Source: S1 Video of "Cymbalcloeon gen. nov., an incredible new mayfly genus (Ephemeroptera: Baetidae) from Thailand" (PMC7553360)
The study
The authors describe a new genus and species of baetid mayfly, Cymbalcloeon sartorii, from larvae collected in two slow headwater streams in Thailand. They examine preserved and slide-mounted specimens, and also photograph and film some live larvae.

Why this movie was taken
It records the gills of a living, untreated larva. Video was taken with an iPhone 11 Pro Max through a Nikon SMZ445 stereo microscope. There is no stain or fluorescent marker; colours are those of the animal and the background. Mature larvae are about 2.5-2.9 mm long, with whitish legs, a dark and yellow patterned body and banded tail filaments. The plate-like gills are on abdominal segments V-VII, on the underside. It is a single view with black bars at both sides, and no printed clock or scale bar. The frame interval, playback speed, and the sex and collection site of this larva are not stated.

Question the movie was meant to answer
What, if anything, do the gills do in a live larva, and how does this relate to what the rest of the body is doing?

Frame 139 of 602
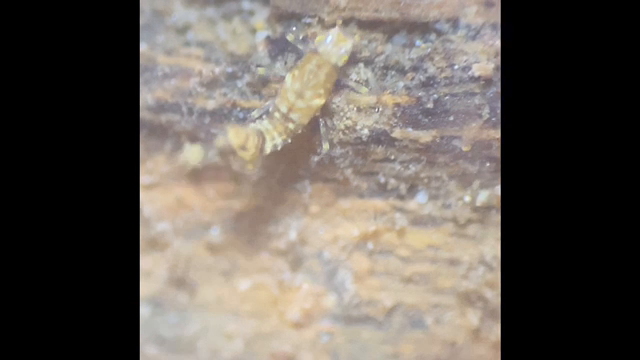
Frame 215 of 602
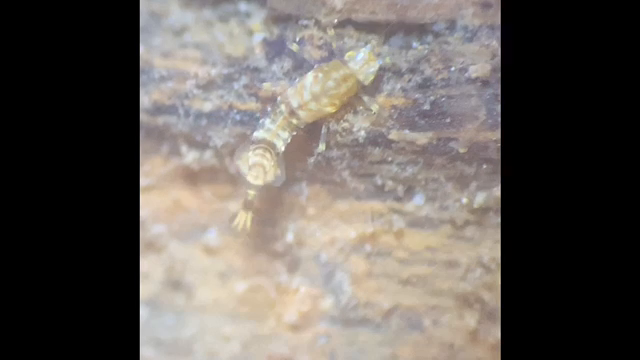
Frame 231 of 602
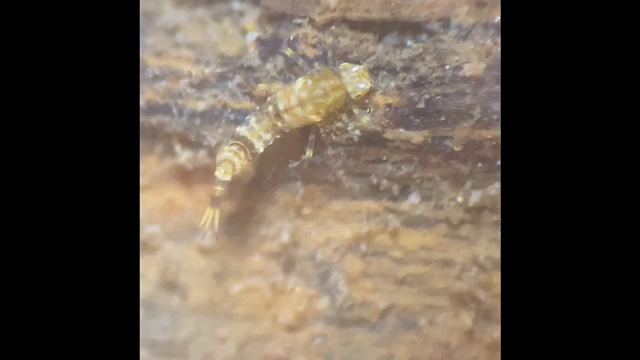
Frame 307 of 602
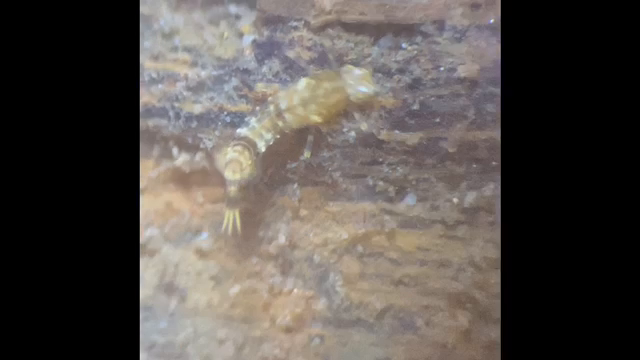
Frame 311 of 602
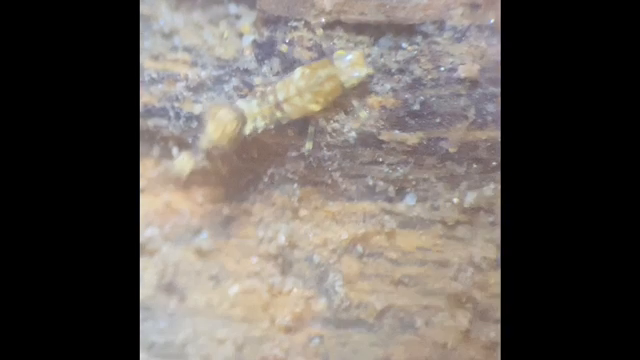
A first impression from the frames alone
Plates of several segments form one overlapping skirt that seems to open and fold as a unit. Seen: when spread, the plates make a nearly continuous translucent rim with nested outlines (172, 215). At 206 they lie back as a smooth envelope tapering along the hind segments. No plate is clearly open while its neighbour is closed. Established: in some other mayflies serial gills beat with a phase lag along the body. Inference: these ventral gills may work in near synchrony as a composite clapping paddle, squeezing water from beneath the abdomen rather than rowing it along a series. Resolution is too low to exclude a small lag.

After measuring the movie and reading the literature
Mayfly gills beat nearly together, as already reported
The belly gills of this tiny mayfly larva usually open and close together, as its discoverers already reported; one clear frame out of 26 shows the front plate more than half open while the rear plate is folded, so strict unity is doubtful but a delay between plates is not shown.

Two things this movie cannot show should come first. It cannot show a time delay between gill plates, because only alternate frames were available, the frame rate is unstated, and the rear plate's series has no significant period (p 0.67). And it cannot show what the beat does to the water, because no flow was measured. Roll of the abdomen was not controlled either.

The larva has three pairs of gills, plates slung beneath abdominal segments V-VII. The first reader saw them open and fold as one overlapping skirt and suggested a clapping paddle that squeezes water from under the body. The near-synchrony is real and already in print: the authors report 'near-synchronous protraction', liken it to cymbals, give 11.69 beats per second from five counts, and cite this movie.

My measurement agrees. In 26 usable frames of this one larva, the front plate (V) and the bright rear plate (taken as VII) were both out in 16 and both in in 5: agreement in 21 of 26, with about 15 expected by chance. The two extents correlate at 0.73, or 0.54 if four frames with a bad edge are kept. A first, faulty detector gave only 0.22. I noticed no frame of 30 with one side open and the other folded, but this was by eye.

The stronger claim, that no plate is clearly open while its neighbour is closed, has a counter-example. In frame 231 the front plate is more than half out while the rear plate is folded, whichever row of pixels is used. It is the only robust case: 1 of 26. Three others (209, 217, 221) depend on the row chosen, and 237 is intermediate. Frame 225, with a similar front plate but a rear plate further out, hints at a lag, yet the contrast almost vanishes in the lowest row band. The simplest cause of mismatch may be that the largest plate opens wider or longer; roll or a small lag are not excluded.

From the side the plates are separate fans (frame 439), and the live photograph in Fig 3A shows a gap between the first plate and the next. The skirt is therefore nested plates seen from above.

The squeezing idea remains untested. Robotic paddles and mantis shrimp show that phase matters for flow, but they are other systems.

Verdict: near-synchrony confirmed and in the source paper; strict unity contradicted by one frame; phase lag and pumping mechanism unshown. The nearest paper is the source itself, and only the plate-by-plate count is added. A full-rate ventral film of several larvae with tracer particles would settle the rest.

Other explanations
(1) Strictly synchronous single unit. For: 21 of 26 agree; rims nest. Against: frame 231; Fig 3A gap between plates. About 25%, since one robust frame is thin evidence.
(2) Small lag or hybrid metachrony within near-synchrony (compare mantis shrimp). For: 231, weakly 225 versus 231. Against: no beat resolved, lag sign unreadable, contrast fades in the lowest band. About 20%.
(3) Plate V is larger, opens wider or stays open longer, no lag. For: V is the largest plate (Figs 6A, 7); 4 of 5 mismatches are V out/VII folded, as this predicts. Against: nothing decisive. About 35%, the favoured cause of mismatch.
(4) Mismatch produced by roll, blur or bending. For: the abdomen swings and blurs; roll was not measured. Against: 225 and 231 match the template (r 0.97, 0.92). About 20%.
(5) Left-right alternation. Noticed in 0 of 30 frames by eye, unmeasured. Under 5%, and separate from 1-4.

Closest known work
Nearest: PMC7553360, opened: same species and movie; already reports near-synchrony, the cymbal likeness and rate. Left as new: only a plate-by-plate count, with one robust mismatch frame. PMC12750104, opened by keyword: same species, China; gill shape, no beat in passages returned. PMC9836710, opened by keyword: Megabranchiella, ventral gill I, adaptation to habitat, no gill beat in passages returned. PMC6837200, opened by keyword: robotic paddles; synchronous gives less total momentum than metachronal; different system. PMC10303694, opened by keyword: hybrid metachrony of mantis shrimp pleopods; different animal. Seven searches (15, 17, 21, 22, 31, 32, 37) returned no mayfly gill-kinematics study; that literature may lie outside the open set.

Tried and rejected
V edge failed at 159, 163, 167, 233 (excluded by eye, after the fact; exclusion raises rho from 0.54 to 0.73). V bands also disagree at 207 (29.2 versus 18.5-18.8) and 213 (32.2 versus 14.8-16.2); the median was kept. A first VII detector tripped on furrows, rho 0.22, p 0.25, and was replaced. VII has no significant period (permutation p 0.67), so no beat rate is claimed. Left side not measurable. No frame-rate metadata. Side view 409-529 too blurred and brief for phase. Not run: a roll control and a blinded left-right score, because the call budget was nearly used up. Three of the four V-out/VII-folded frames (209, 217, 221) were rejected as dependent on row choice.

